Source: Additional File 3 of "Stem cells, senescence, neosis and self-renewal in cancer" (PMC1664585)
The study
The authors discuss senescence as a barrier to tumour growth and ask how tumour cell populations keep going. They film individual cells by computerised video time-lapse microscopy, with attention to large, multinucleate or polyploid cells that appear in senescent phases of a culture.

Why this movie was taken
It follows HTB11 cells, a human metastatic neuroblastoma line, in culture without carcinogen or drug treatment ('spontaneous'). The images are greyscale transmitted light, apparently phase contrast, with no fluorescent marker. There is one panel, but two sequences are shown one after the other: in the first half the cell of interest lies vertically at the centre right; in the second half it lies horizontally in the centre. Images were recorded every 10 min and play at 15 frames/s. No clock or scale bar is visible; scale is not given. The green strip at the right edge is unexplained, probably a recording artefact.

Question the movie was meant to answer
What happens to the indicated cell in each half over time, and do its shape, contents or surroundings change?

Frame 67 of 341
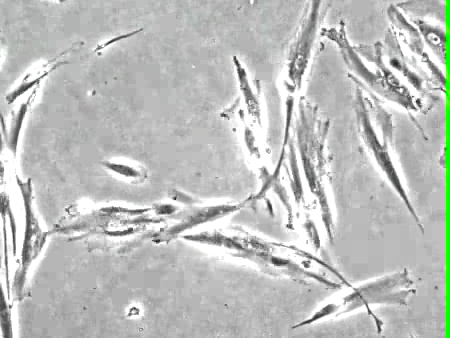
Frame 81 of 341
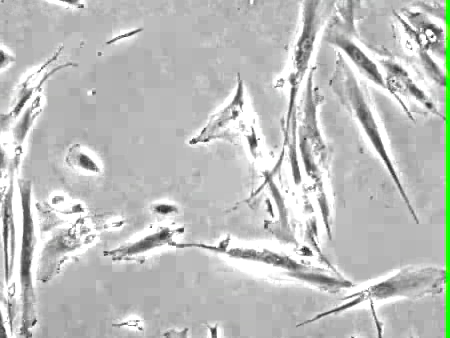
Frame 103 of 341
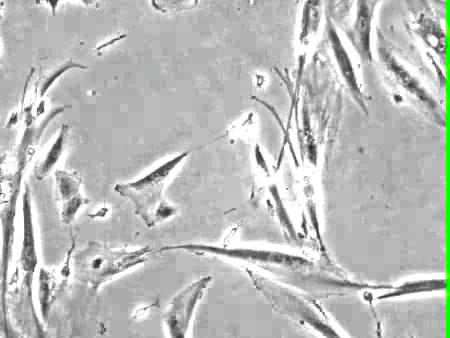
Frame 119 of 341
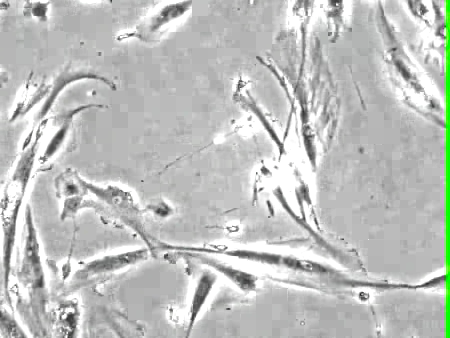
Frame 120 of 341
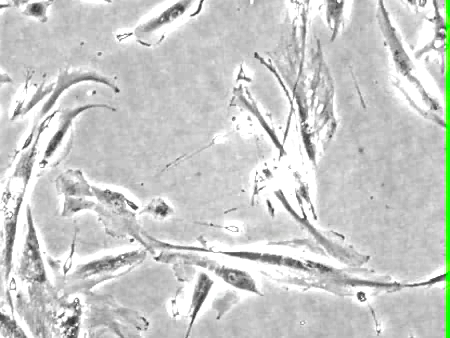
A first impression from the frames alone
A small refractile body leaves the upright cell's waist and then behaves as a living unit. Seen: a knob appears at the waist, becomes a small ringed refractile body, moves clear by about 84, and lies nearby as a shape-changing form (88-107). The upright cell stays attached and does not round up. Inference: this is budding-like behaviour from a cell probably meant as a target. A small overlying cell leaving, or shedding of a cytoplasmic fragment, explains it equally well.

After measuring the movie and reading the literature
Tiny roaming cell emerges from larger cell's waist
One tiny crawling body comes off the narrow waist of a large neuroblastoma cell, as the authors' own caption says; similar bodies in the same dish were seen walking over another cell, so the clip cannot show whether the large cell made this body or only carried it.

First, what this film cannot settle. A birth and a passing small cell stepping off would look alike here, and the test that separates them, seeing the body climb on, was negative: nothing its size is seen boarding the upright cell in every frame from 44 to 71 or round its stalk at 28-68. There is no DNA or membrane label.

What is seen, in one cell: a pronged body with a bright centre appears at the narrow waist at frames 69-72, is blurred by compression at 76-79, and is free by 81-84. It crawls about 34 px net over frames 84-118 while specks stay still, changes shape, and is lost at another cell about frame 132. The parent stays elongated with a visible nucleus. A dark hook that precedes the body stays with the parent. No division is seen, and the size measure is too noisy to rule out modest growth.

What the neighbours show: two of two bodies followed at the thin horizontal cell crossed it and came free on the other side (frames 137-159). A third boards it at about 151-152 and stays at least 40 frames. So small bodies here do use large cells as tracks. Against that, none of three emergences traced backwards shows a boarding, only one of three comparison bodies was free before the event, and the target is the smallest of the four. The saturated halo at the waist could have hidden it, but that is no proof.

What the body is: in sister movie File 4 the one body followed through rounding becomes two crawling bodies within about ten frames. So at least one body of this look is a dividing cell. Extending that to the target is inference, and the cell line of File 4 is not named in its legend.

The event itself is in the source paper: the legend of this movie calls it a Raju cell emerging from the vertical cell. Figure 1 is only a scheme. The text passages found do not discuss passing cells. Neuroblastoma lines are known mixtures of small and large flat cells, which makes a passing small cell plausible but untested.

My judgement: passing small cell 50%, budding 20%, shed fragment 20%, cell-in-cell escape 5%, artefact or other 5%. The event is real and already reported; what remains is a caution about its cause. Two-colour mixing of small and large cells, or filming isolated large cells with a DNA label, would decide it.

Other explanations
1. True budding of a small nucleated daughter (neosis, the authors' reading), about 20%. For: no boarding seen, emergence at the waist, possible fine link at 80, and 1 dividing small body in File 4. Against: no nuclear bud or DNA passage seen; no division in about 50 frames although the paper says Raju cells resume mitosis at once. 
2. Shed cytoplasmic fragment, about 20%. For: smallest of the four bodies measured, released as the parent moves, neither growth nor division seen, no boarding seen; anucleate fragments can stay motile (established knowledge). Against: 1 look-alike in File 4 divides, but that says nothing direct about the target. 
3. Cell-in-cell escape, about 5%. For: hidden beforehand, host intact. Against: no vacuole seen at the waist. 
4. Compression or focus artefact, about 2%. Against: seen on both sides of frames 76-77 while 2 of 2 specks stay still. 
Remainder (about 3%): something else.

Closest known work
Nearest: PMC1664585 (opened), the same event in the same movie, named Raju-cell emergence; it treats origin from the upright cell as established. PMC11394378 (opened, passages): review of neosis crediting these live-imaging studies; no separate look at this clip in the passages read. PMC8334289 (opened, passages): small cells from irradiated 4T1 giant cells by time lapse and single-cell cloning, a design that excludes passers-by; different cells and treatment. PMC2647534 (opened, passages): neuroblastoma lines include small, low-cytoplasm N-type and large flat S-type cells, and most S-type lines studied held a few N-type-like cells; no riding or release shown. PMC2001500 (abstract only). What is left as new: only the caution that 2 similar bodies visibly cross another cell in this same film and that no boarding or birth is seen for the captioned body.

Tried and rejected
Automatic halo tracking merged the target with its neighbour (15 of 53 frames); replaced by tracking guided by hand-placed positions. Footprint size worked only for the bottom body (39 of 43 frames, slope -1.23 px/frame, no growth) and failed for target, left and mid. By rim area the left body rises (26 to 61 px by thirds, slope 2.37) and the others do not, so absence of growth is not claimed for the class. The ring on the stalk at 32-45 is not the target: smaller, and leaves by about 47. The hook at 67-70 is not the released body. My earlier statement that three equivalent bodies were free long before the event was wrong: one was. My earlier 65% for a passing cell is lowered to 50% because the boarding test was negative. Literature searches gave no matching neuroblastoma case.

